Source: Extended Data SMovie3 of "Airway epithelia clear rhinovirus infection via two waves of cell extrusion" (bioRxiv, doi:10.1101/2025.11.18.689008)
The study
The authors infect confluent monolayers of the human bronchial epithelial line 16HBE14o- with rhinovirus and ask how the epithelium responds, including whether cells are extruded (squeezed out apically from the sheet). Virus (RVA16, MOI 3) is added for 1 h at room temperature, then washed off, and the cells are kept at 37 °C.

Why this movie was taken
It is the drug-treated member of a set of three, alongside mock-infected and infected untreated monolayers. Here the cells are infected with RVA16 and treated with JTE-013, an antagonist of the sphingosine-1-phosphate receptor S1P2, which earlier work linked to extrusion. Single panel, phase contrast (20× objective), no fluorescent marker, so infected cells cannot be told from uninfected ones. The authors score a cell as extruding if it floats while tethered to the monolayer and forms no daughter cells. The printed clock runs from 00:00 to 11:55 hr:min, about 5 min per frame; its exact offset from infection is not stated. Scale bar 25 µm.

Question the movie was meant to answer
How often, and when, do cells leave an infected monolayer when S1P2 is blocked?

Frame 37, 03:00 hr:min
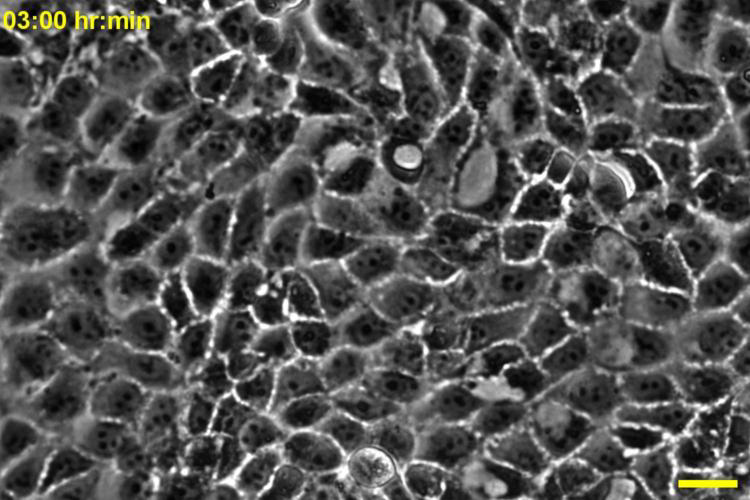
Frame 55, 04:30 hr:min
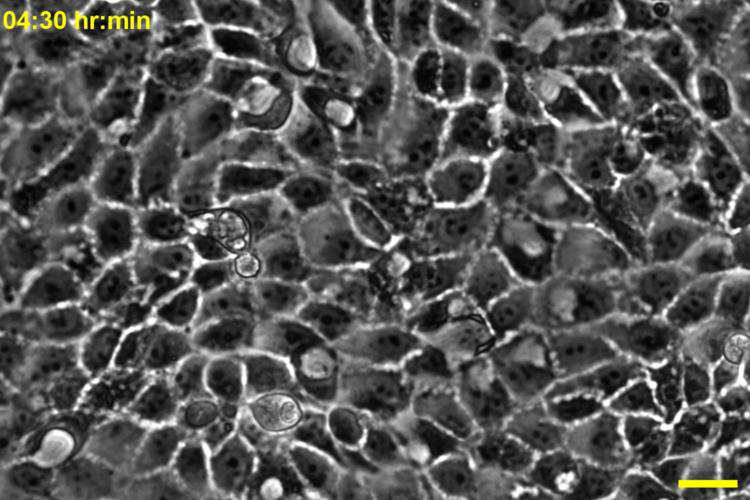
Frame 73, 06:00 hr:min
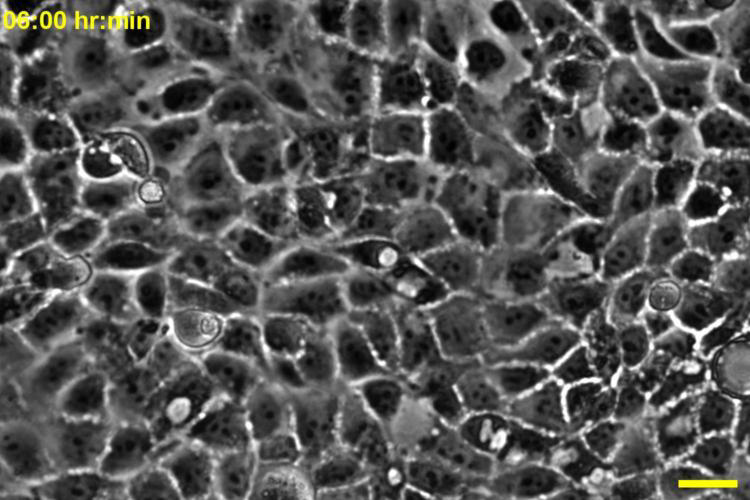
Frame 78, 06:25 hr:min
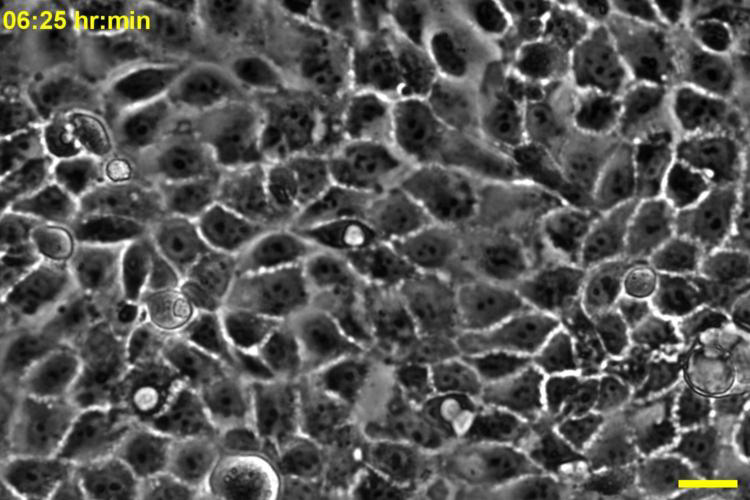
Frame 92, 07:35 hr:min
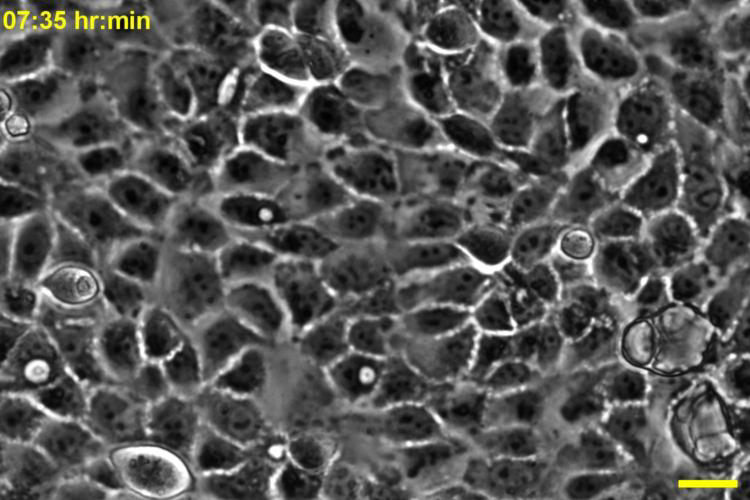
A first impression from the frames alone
Large vacuole-like compartments fill and empty in surviving cells. Seen: pale compartments appear from 01:40, can reach nearly cell length, fade or vanish between adjacent sampled times and refill, usually leaving a nucleated cell. Established: large vacuoles can follow disturbed endosomal or phosphoinositide traffic, and JTE-013 has off-target effects on sphingolipid enzymes. Inference: lipid imbalance, altered fluid transport or virus-driven traffic may cause repeated swelling and discharge. The notes found these compartments rare in the comparison films, so the drug, alone or with virus, is a leading suspect. That would complicate reading this movie as a pure S1P2 test.

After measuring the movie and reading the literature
Drug-treated infected airway cells repeatedly fill and empty
In one rhinovirus-infected sheet of airway cells treated with JTE-013, pale fluid-like pockets (up to 10 clear ones in a sampled frame) appear in the cells; 4 of 6 followed shrank by about half or more within 5-10 minutes, three of these grew back, and the one cell followed longest survived; the infected sheet without drug shows a few such pockets, later, and the mock sheet no clear one.

No movie here has drug without virus, no marker labels the compartments, and each condition is one field. Cause and identity are therefore untested; what follows is what can be seen.

Bronchial cells infected with rhinovirus and treated with JTE-013 fill with pale compartments, empty, and fill again. In one cell a compartment present at 01:40-01:55 is gone five minutes later, returns by 02:20, exceeds 200 um2, collapses around 03:55-04:05, and a smaller one comes and goes by 05:05. The same nucleated cell is still in the sheet at 06:45. Of six compartments followed, four shrank by about half or more within 5-10 minutes and three of those refilled; two did not cycle clearly. I found no regular period. Local sharpness dips a little at both losses in the first cell, but the compartment is also full at that sharpness, so focus is an unlikely cause.

I shuffled candidate crops from the three movies and labelled them with the source hidden. Clear compartments made up 62 of 230 crops with drug and virus, 10 of 201 with virus alone and 0 of 89 in mock. A looser sample gave 12 of 194, 6 of 168 and 0 of 166, plus one doubtful case in mock. These are repeated sightings by one reader, and the looser difference between infected movies is small. With drug, 40 of 62 sightings fall between about 02:40 and 06:10. A drug effect is about as likely as not.

Their nature is open. Three of the six show what looks like a neck to a cell border, and another compartment begins as bright spots along a border. I favour, narrowly, fluid entering from or leaving to the space between cells over closed endosomal vacuoles. Against it, one collapse matched swelling of a neighbouring pocket but the relation failed over the longer record, and beaded borders reach the same level with virus alone, where pockets are few.

The paper treats JTE-013 as an S1P2 blocker; Fig. 2f and 2g, which plot this experiment, have no drug-only arm and no compartments. JTE-013 also inhibits dihydroceramide desaturase and sphingosine kinases at doses in common use; the dose here was not in the passages I read. The nearest known behaviour is the giant vacuole of Schlemm's canal. What is left as new is the repeated collapse and refilling in this setting. Its use is a caution, to be settled by a JTE-013-only sheet and S1P2 knockout. The journal version was not opened.

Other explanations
1. Closed endolysosomal or macropinocytic vacuoles, about 35%. For: round shape, lobes merging (E f76-80), several vacuoles in one cell (f108-140); JTE-013 inhibits Des1 and sphingosine kinases (PMC8748775). Against: near-total loss in 5-10 min with refilling in 5-20 min needs fast discharge. Untested: LAMP1/Rab7, dextran.
2. Blisters beneath cells on glass, about 12%. For: A is large, has no dark membrane ring at first, and leaves thin pale cytoplasm. Against: ringed spheres in C, E, F.
3. Transcellular holes from loss of Rho tension, about 4%. Against: fringes, rims and lobes look like volumes.
4. Dying, extruding or engulfed cells for a minority of sightings, about 5%; possible for the large multichambered object (f80-108), not for A.
5. Focus or display artefact, under 5-10%: small sharpness dips at A's two losses count for it; equal sharpness with A full at f44 counts against it. Movie means differ (83, 117, 89), so crops were normalised.
As cause of the difference between movies: virus alone with field or well variation, about 40-50%, as likely as a drug effect on this evidence.

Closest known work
Nearest opened: PMC9944300 (passages), giant vacuoles of Schlemm's canal as pressure-driven inverse blebs that form and collapse over minutes. Same kind of dynamics; differs in endothelium, imposed flow, modelling, no drug or virus.
PMC8748775 (opened, passages): JTE-013 at about 10 uM inhibits Des1, SK2 (IC50 4.3 uM) and SK1 and raises dihydroceramides and sphingosine. Same drug; no vacuole hit in the passages read.
PMC11542918 (opened, passages): giant unilocular vacuole in suspended mammary cells after actin disruption; Rho and ROCK inhibitors did not cause it, which counts against simple loss of Rho signalling. Not an attached sheet.
Abstracts only: PMC11599563 (late LAMP-1 vacuoles in hypotonic medium), PMC11581322 (transient vacuolation from 3 hpi after massive BK polyomavirus entry), PMC8350895 (sphingolipid drug blocking PIKfyve-dependent traffic).
Left as new: repeated collapse and refilling in cells of a rhinovirus-infected, JTE-013-treated bronchial sheet; no paper found for this in checks, a limited search of titles and abstracts.

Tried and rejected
Simple bright-blob detectors mostly caught borders and haloes and were not used; a check returned nothing; the ring detector at low threshold was too loose, so one strict set and one random loose set were read. General fluid exchange between neighbouring pockets: not supported (r=-0.17). Regular period: not shown, and traces carry tracker noise. Border beading as predictor of pockets: fails in the virus-only movie. Focus as the cause for A: unlikely, though small dips coincide with both losses.

